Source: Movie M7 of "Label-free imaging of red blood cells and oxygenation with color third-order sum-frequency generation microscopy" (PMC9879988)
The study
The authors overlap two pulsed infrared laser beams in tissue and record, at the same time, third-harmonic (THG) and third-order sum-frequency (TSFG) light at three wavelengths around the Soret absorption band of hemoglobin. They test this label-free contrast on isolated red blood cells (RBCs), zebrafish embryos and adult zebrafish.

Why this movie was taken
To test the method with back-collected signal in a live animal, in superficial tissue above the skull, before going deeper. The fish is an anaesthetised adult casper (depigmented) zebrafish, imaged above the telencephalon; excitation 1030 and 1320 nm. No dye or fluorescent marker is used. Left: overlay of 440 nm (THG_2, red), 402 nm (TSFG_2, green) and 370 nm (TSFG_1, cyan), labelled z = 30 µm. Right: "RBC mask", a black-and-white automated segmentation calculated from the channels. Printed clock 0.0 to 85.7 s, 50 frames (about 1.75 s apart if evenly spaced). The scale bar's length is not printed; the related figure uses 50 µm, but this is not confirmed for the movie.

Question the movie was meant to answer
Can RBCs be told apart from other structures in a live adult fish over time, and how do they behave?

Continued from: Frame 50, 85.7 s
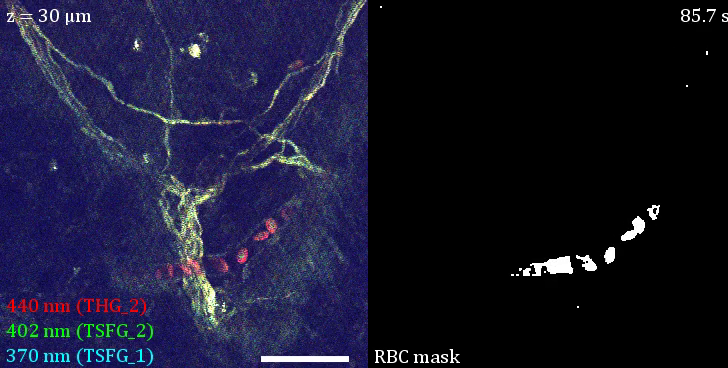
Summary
A narrow vessel, probably a capillary, carries flattened, hemoglobin-packed red cells through superficial tissue above the skull, presumably driven by the heartbeat. Its wall shows as two faint fixed lines, about 11 µm apart if the scale bar is 50 µm; on that scale the red cells measure about 9 by 6 µm. The cells give relatively strong THG_2 signal because hemoglobin's Soret absorption changes the balance among the three wavelengths. The more evenly emitting fibres, probably nerves, stay in place.

From 0.0 to 85.7 s the red cells keep to one curved path, but their spacing changes from scan to scan. Nearly continuous rows (24.5, 47.2, 63.0 s) alternate with plasma-like gaps (26.2, 38.5 s), sparse cells (42.0, 50.7 s) and tight stacks (31.5, 40.2, 77.0 s). How full the vessel is at one scan does not predict the next, and there is no lasting rise, fall or blockage, so perfusion is sustained but uneven. Single cells, occasionally two, also appear beside another fibre bundle in 22 of the 50 scans, counting faint ones, probably in a second vessel. Cells cannot be matched between scans, so direction and speed stay unknown. Cell signal at the end beyond the fibre crossing fades over the movie while the bend does not dim, probably from a small focus shift.

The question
The movie answers the question partly. In the overlay, red cells are clearly distinguished from fibres and compact bright bodies by spectrum, shape and movement, although no independent red cell label confirms identity. The mask follows the main row well along the bend and arm, and excludes the fibres away from the row.

The mask is weaker elsewhere. At the crossing it fragments at 49.0 s, yet at 75.2 s it fills a block of fibre where no cell shows, and it covers this block about 1.4 times as often as cell signal does. It never marks the same bundle just above or below, so its rejection of fibres may depend partly on place as well as on spectrum. In the second vessel it marks cells only in one small patch, missing a strong one at 14.0 s and another at 85.7 s. It also fuses crowded cells (31.5, 63.0 s), so it locates red cells better than it counts them.

Their behaviour is shown as passage with changing spacing, without stopping. One scan every 1.75 s cannot give speed, direction or heartbeat timing, and oxygenation is not measured here.

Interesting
1. Many red cells have a THG_2-rich rim around a centre with more balanced signal (36.7, 42.0, 80.5 s). This is most likely the hemoglobin-poor nucleus: in the same study's movie of isolated cells (M1), zebrafish red cells have a sharply bounded, oval dark centre in THG at 1240 to 1300 nm, while a human red cell shows only a slight central dip. A live DNA stain in the flowing cells would settle it.

2. Crowded stretches and plasma gaps alternate without a lasting trend. Slow cells, perhaps including white cells that this contrast does not identify, may hold up those behind, or upstream branches may feed the vessel unevenly. But the gaps and filling vary about as much as randomly spaced cells would, so no special cause is needed. Fast line scans along the vessel, with a plasma dye, labelled white cells and a heartbeat recording, could separate these explanations.

3. Cells appear intermittently beside the second fibre bundle (two in line at 26.2 s, one at 85.7 s). This suggests a sparsely perfused vessel running alongside a possible nerve. A second vessel is likely, but nerve identity and any functional link are speculative. Endothelial and neuronal reporters with volume imaging would test the anatomy; nerve stimulation could test whether it changes flow.

